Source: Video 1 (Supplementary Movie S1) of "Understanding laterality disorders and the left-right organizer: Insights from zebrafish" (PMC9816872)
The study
A review of human disorders of left-right organ placement and of what zebrafish embryos show about how left-right asymmetry is set up. It also describes ways to score organ asymmetry in living embryos.

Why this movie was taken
It illustrates that some organs can be examined in unlabelled, transparent living embryos under a dissecting microscope, helped by watching heart contractions and blood flow. It shows one wild-type, untreated embryo at 2 days post-fertilization. There is no fluorescent marker, so the colours do not report any molecule. Single panel. V marks the ventricle and A the atrium; white lines drawn in the first frame accompany these labels and are gone in the last. The printed clock is minutes:seconds and runs from 00:00 to 00:05, over 40 frames. No scale bar is visible in the first or last frame, and the viewing side (dorsal or ventral) is not stated, so image left and right should not be assumed to be the embryo's own.

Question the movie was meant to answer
Can the heart's two chambers, their arrangement and their movement be seen in a living, unlabelled embryo, and how are the chambers placed relative to each other?

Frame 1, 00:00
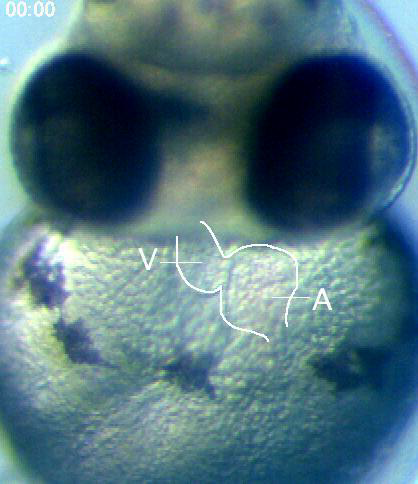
This is the embryonic heart of a living wild-type zebrafish at 2 days, lying between the head and the yolk, where the transparent body wall leaves it visible without a label. At this stage the heart is a looped, two-chambered tube: from other work, venous blood crosses the yolk into the atrium, passes through the narrow atrioventricular canal into the ventricle, and leaves toward the head through the outflow tract. Cardiomyocytes drive this flow by contracting in sequence, atrium first. Earlier, cilia in Kupffer's vesicle bias Nodal signalling to the left, which helps direct heart jogging and looping, so chamber placement is a readout of left-right patterning.

Here the chambers already sit side by side rather than in a straight line, as expected after looping. The drawn outlines narrow sharply between them at the presumed atrioventricular canal; the ventricle's open end points toward the head and the atrium's toward the yolk. The atrium looks faintly tinted compared with its surroundings, perhaps because it holds blood. Pigmented eyes and dark melanophores over the yolk fit the stated age. One frame cannot show the phase of the beat, and without a stated viewing side I cannot assign the ventricle to the embryo's left or right. The next frames should test whether contraction reveals both chambers without the outlines.

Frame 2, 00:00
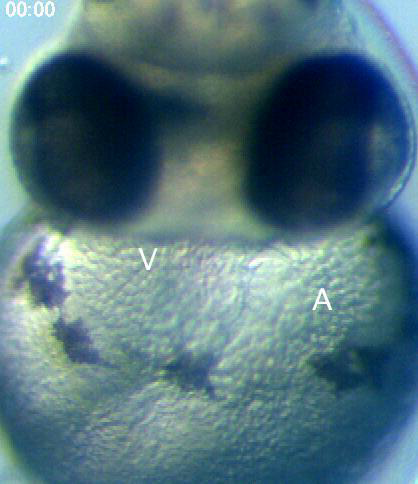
The atrium has probably contracted and emptied into the ventricle, so the heart is now near the end of atrial systole, with the ventricle filled. Within about 0.15 s, the faint reddish tint has left the atrium, which now looks pale with a bright glint along its head-side edge next to the canal. A comparable tint has appeared on the ventricular side. This reciprocal change supports the earlier guess that the tint is blood: haemoglobin in the red cells provides natural contrast, and the atrial cardiomyocytes squeeze those cells through the atrioventricular canal.

The glint probably comes from light bending at the atrium's changed surface or at the yolk beneath it. The eyes and melanophores hold their positions, so whole-embryo movement does not explain the change. With the outlines gone, the chamber walls are hard to trace, and the shifting blood reveals the chambers better than their edges do. Two moments cannot give the heart rate or show valve action.

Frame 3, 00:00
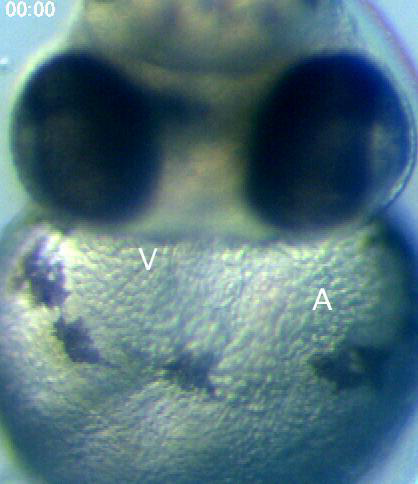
The heart has probably moved into ventricular systole while the atrium relaxes and refills. One frame later, about 0.15 s, a faint reddish tint has returned to the middle and yolk side of the atrium, while the part beside the canal is still pale, and the tint has faded from the ventricular side. The simplest reading is that the ventricular cardiomyocytes are now ejecting red cells toward the outflow tract while venous blood enters the atrium from the yolk. From other work, this alternation arises because the impulse starts at the atrium's inflow end and slows at the atrioventricular canal, so the ventricle fires only after the atrium has filled it.

The glint at the atrium's head-side edge has gone, which supports the idea that it depended on atrial shape. The eyes and melanophores stay in place, so the heart itself is moving. Blood leaking back through the canal should redden the canal side first, so the pattern favours filling from the veins, but some backflow cannot be excluded because individual red cells and the outflow are not resolved.

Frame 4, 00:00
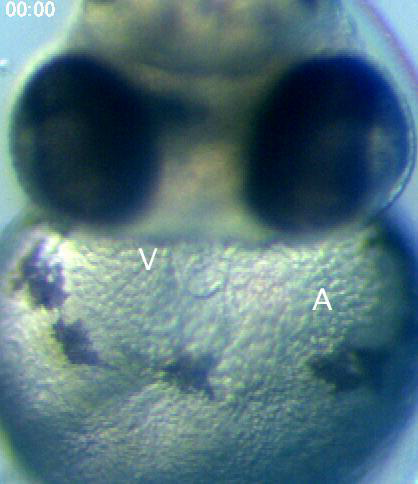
The ventricle is probably near the end of its contraction while the atrium reaches fuller filling. A short, rounded edge, bright with a dark rim, now stands out on the ventricular side of the presumed canal, close to where the first frame's outline put the yolk-side border of the ventricle. It is probably the ventricular wall: as its cardiomyocytes shorten, the wall should thicken and curve more tightly around a smaller lumen, bending light enough to show its border without a label. A separate, straighter line beside it runs along the canal-side border of the atrium. The reddish tint in the atrium has deepened and now reaches the part beside the canal, with none returning to the ventricular side, which fits blood collecting in the atrium before its next beat and supports the reading of ventricular systole.

The melanophores just below barely move, so local heart motion explains the edge better than a shift of the embryo. The whole ventricular outline is not visible, so the identification stays provisional. Valve closure and ejection are not resolved, and backflow remains possible.

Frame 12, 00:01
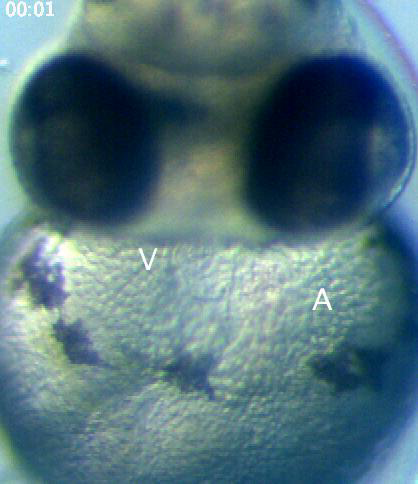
The heart has run through almost three more beats and returned to nearly the same state, with the atrium refilled and the ventricle probably contracting. Three times in this interval the atrium reddened, then turned pale as tint appeared on the ventricular side. Before the latest emptying, the tint faded first from the atrium's yolk end while it was still strong toward the head and the canal. That order fits a contraction that starts at the inflow end and pushes red cells into the ventricle before the ventricle fires. Successive emptyings are about 0.45 s apart, a little over two beats per second, though at about seven frames per second this is a coarse estimate.

The rounded edge that is probably the ventricular wall has weakened to a flatter, faint line, and the straighter atrial border stands beside it, so the wall's contour changes with the beat and is not a fixed boundary. The chambers keep their side-by-side arrangement. Atrial reddening could still include some backflow: in other work, flow through the canal at 48 hours is reversed for about a third of each cycle, before functional valve leaflets emerge (PMC2773122).

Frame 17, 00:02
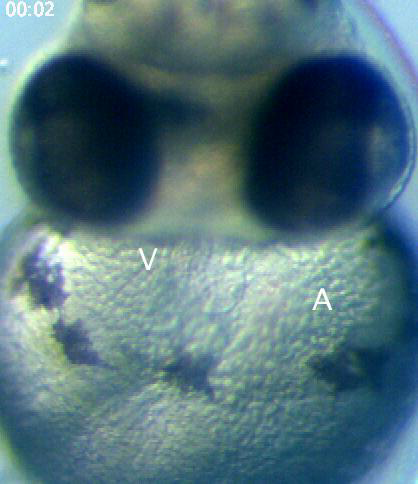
The heart keeps beating in the same alternating pattern, and it is now probably early in ventricular systole as the atrium starts to refill. Since the last note the atrium has emptied twice, each time as tint appeared on the ventricular side, and fast motion smeared the heart's detail while the blood was shifting. Now most tint has left the ventricular side, and a faint tint is back toward the yolk side of the atrium while its canal and head sides are still pale, which again fits filling from the veins.

The rounded edge is visible again, but it lies farther toward the yolk and the atrium than it did when the atrium was red. At that earlier moment it was a shallower curve, with the straight atrial border as a separate line beside it. If the edge is the ventricular wall, this larger contour fits a ventricle that has only begun to shorten.

The two emptyings came only about 0.3 s apart, but with under three frames per beat the spacing varies with where each beat is caught. Five cycles since the start average about 0.42 s, or 2.4 beats per second. Chamber placement is unchanged, and some backflow remains possible.

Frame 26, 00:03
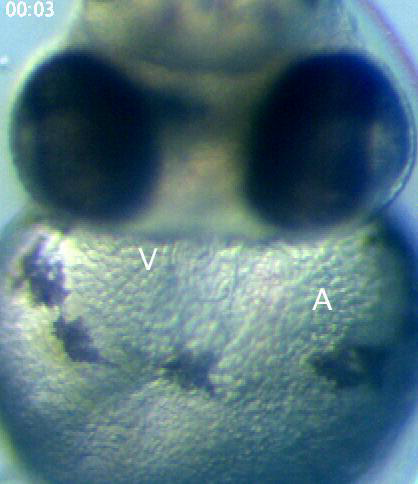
The heart keeps the same alternating rhythm, and it is again probably in ventricular systole with the atrium refilling. Three more atrial emptyings passed in this interval, at even spacings of about 0.45 s. In the latest, the atrium reddened over successive frames, then lost its tint within about 0.15 s as tint appeared on the ventricular side. This fits gradual atrial filling followed by a quick atrial contraction.

The rounded edge moved with the exchange. It was most compact and farthest from the atrium when the atrium was reddest, became a longer curve reaching toward the atrium and yolk as the ventricular side gained tint, and is now in between. Probably it is the ventricular wall, which swells outward as blood arrives and draws in as the cardiomyocytes shorten. The straight line nearer the atrium, visible beside it now, is probably the atrium's border or the canal. A shrinking ventricle would also make room for the filling atrium beside it.

The spacing favours between two and two and a half beats per second. The side-by-side arrangement is unchanged; individual red cells crossing the canal remain unresolved.

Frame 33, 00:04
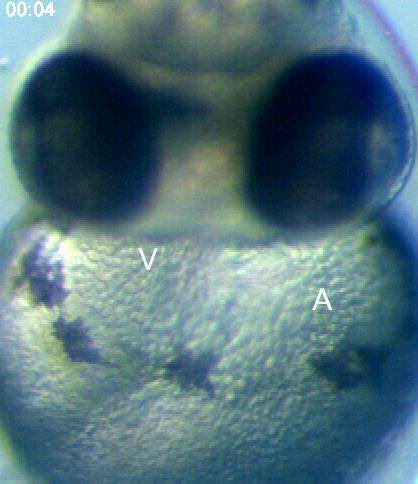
The heart has moved to the opposite phase of the same rhythm, probably partway through atrial systole with the ventricle filling. The atrium has lost most of its tint in about 0.15 s, and tint is appearing on the ventricular side. Detail in both chambers is smeared, as expected if this frame caught the fast contraction itself, and the sharp glint seen on the fully emptied atrium is not present yet.

The atrium emptied three times in this interval, and the last two came only about 0.3 s apart. That short gap does not require a faster heart: with under three frames per beat, one emptying was caught late and the next early. Counted from the first emptying, eleven cycles average about 0.42 s, or 2.4 beats per second, close to the 137 per minute reported at 48 hours (PMC13262856).

When the atrium was pale earlier in this interval, tint had already returned at its yolk end while the part beside the canal was at its palest. Venous blood arriving from the yolk explains this better than backflow through the canal. In this frame that end is pale too, which fits contraction beginning there. Chamber placement is unchanged.

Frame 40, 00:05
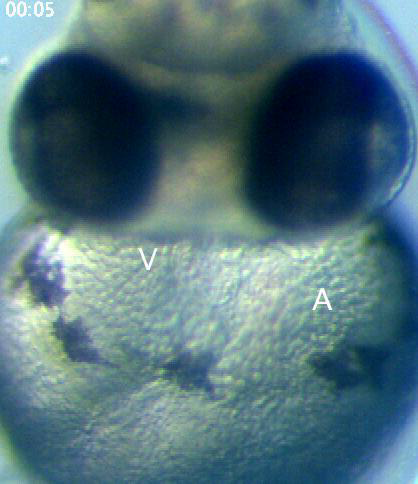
The heart completes two more beats and ends with the ventricle probably contracting and the atrium partly refilled. In the last full beat the atrium went from pale to partly tinted to its reddest, then paled within about 0.15 s as its glint returned and tint appeared on the ventricular side. Now the middle and yolk side of the atrium are tinted again, the canal side is still pale, and the ventricular side has faded. Slow filling from the yolk side and quick emptying fit atrial cardiomyocytes driving red cells forward, though some backflow is not excluded. The last two glinting, pale states are about 0.45 s apart, in keeping with roughly 2.4 beats per second.

When the atrium was reddest, the small rounded contour and the straighter line were again visible together, as on earlier beats. The first is probably the wall of the contracted ventricle, the second the filled atrium's border or the canal.

Through five seconds, moving blood revealed two side-by-side chambers without a label, though their walls showed only intermittently. Assigning the embryo's left or right still requires the viewing side.

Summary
The embryonic zebrafish heart is a looped, two-chambered pump. From other work, venous blood enters the atrium from the yolk, passes through the atrioventricular canal into the ventricle, and leaves toward the head. At 00:00 the chambers already lie side by side, so looping is well under way before the movie starts.

From 00:00 to 00:05, a faint reddish tint, probably haemoglobin in red cells, repeatedly builds in the atrium and then fades as tint appears on the ventricular side. Within each beat the tint comes up first at the atrium's yolk end, then in its middle, then beside the canal, and last in the ventricle. This fits venous filling followed by an atrial contraction that empties blood into the ventricle before the ventricle contracts. The head and melanophores stay steady, so the heart itself moves. Thirteen atrial cycles average about 2.85 frames; at the clock's roughly 6.7 frames per second that is about 0.42 s, or 2.4 beats per second (about 140 per minute), close to the 137 per minute reported at 48 hours (PMC13262856). Chamber arrangement does not change, and no valve is resolved.

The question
Partly. Beating and blood movement can be seen without a label throughout. The outlines at 00:00 place the ventricle and atrium side by side, joined at a narrow canal, with the atrium extending farther toward the yolk. Without the outlines, both chambers are identified mainly by their alternating tint. Late in ventricular contraction, on most beats, a small rounded contour, a straight line and a tinted atrium appear together, the clearest view of wall edges. Complete walls are never visible. The viewing side is unstated. The yolk faces the viewer with no trunk crossing it, which suggests a ventral or frontal view. In that case, if the image is not mirrored, the atrium lies toward the embryo's left and the ventricle toward its right, as expected for normal looping, but this movie alone cannot confirm that.

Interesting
First, the beat is steady. Almost the same image of the heart returns every 17 frames, or six beats, so the occasional uneven spacing of the pale states comes from taking under three frames per beat. This suggests a regular pacemaker and regular conduction to the ventricle. I am fairly confident of the rate; a heart beating more than four times per second could in principle look similar at this sampling, but that would be very fast for this age. Filming at 100 frames per second or more at a known temperature would settle it.

Second, the rounded contour is longest when the ventricle is tinted and most compact just before the next atrial beat, and it lies close to the drawn ventricular border. It is probably the ventricular wall, with the straight line marking the atrium's border or the canal. Confidence is moderate. A myocardial reporter such as myl7:GFP, imaged fast, would identify them.

Third, the atrium reddens from its yolk end while the part beside the canal is still pale, and the ventricle loses most of its tint before that part reddens. Venous inflow therefore explains most of the atrial reddening better than backflow does. Yet in other work flow in the canal is reversed for about a third of the cycle at this age (PMC2773122), so a smaller reverse flow may be hidden here. High-speed imaging of gata1:dsRed red cells would measure it.

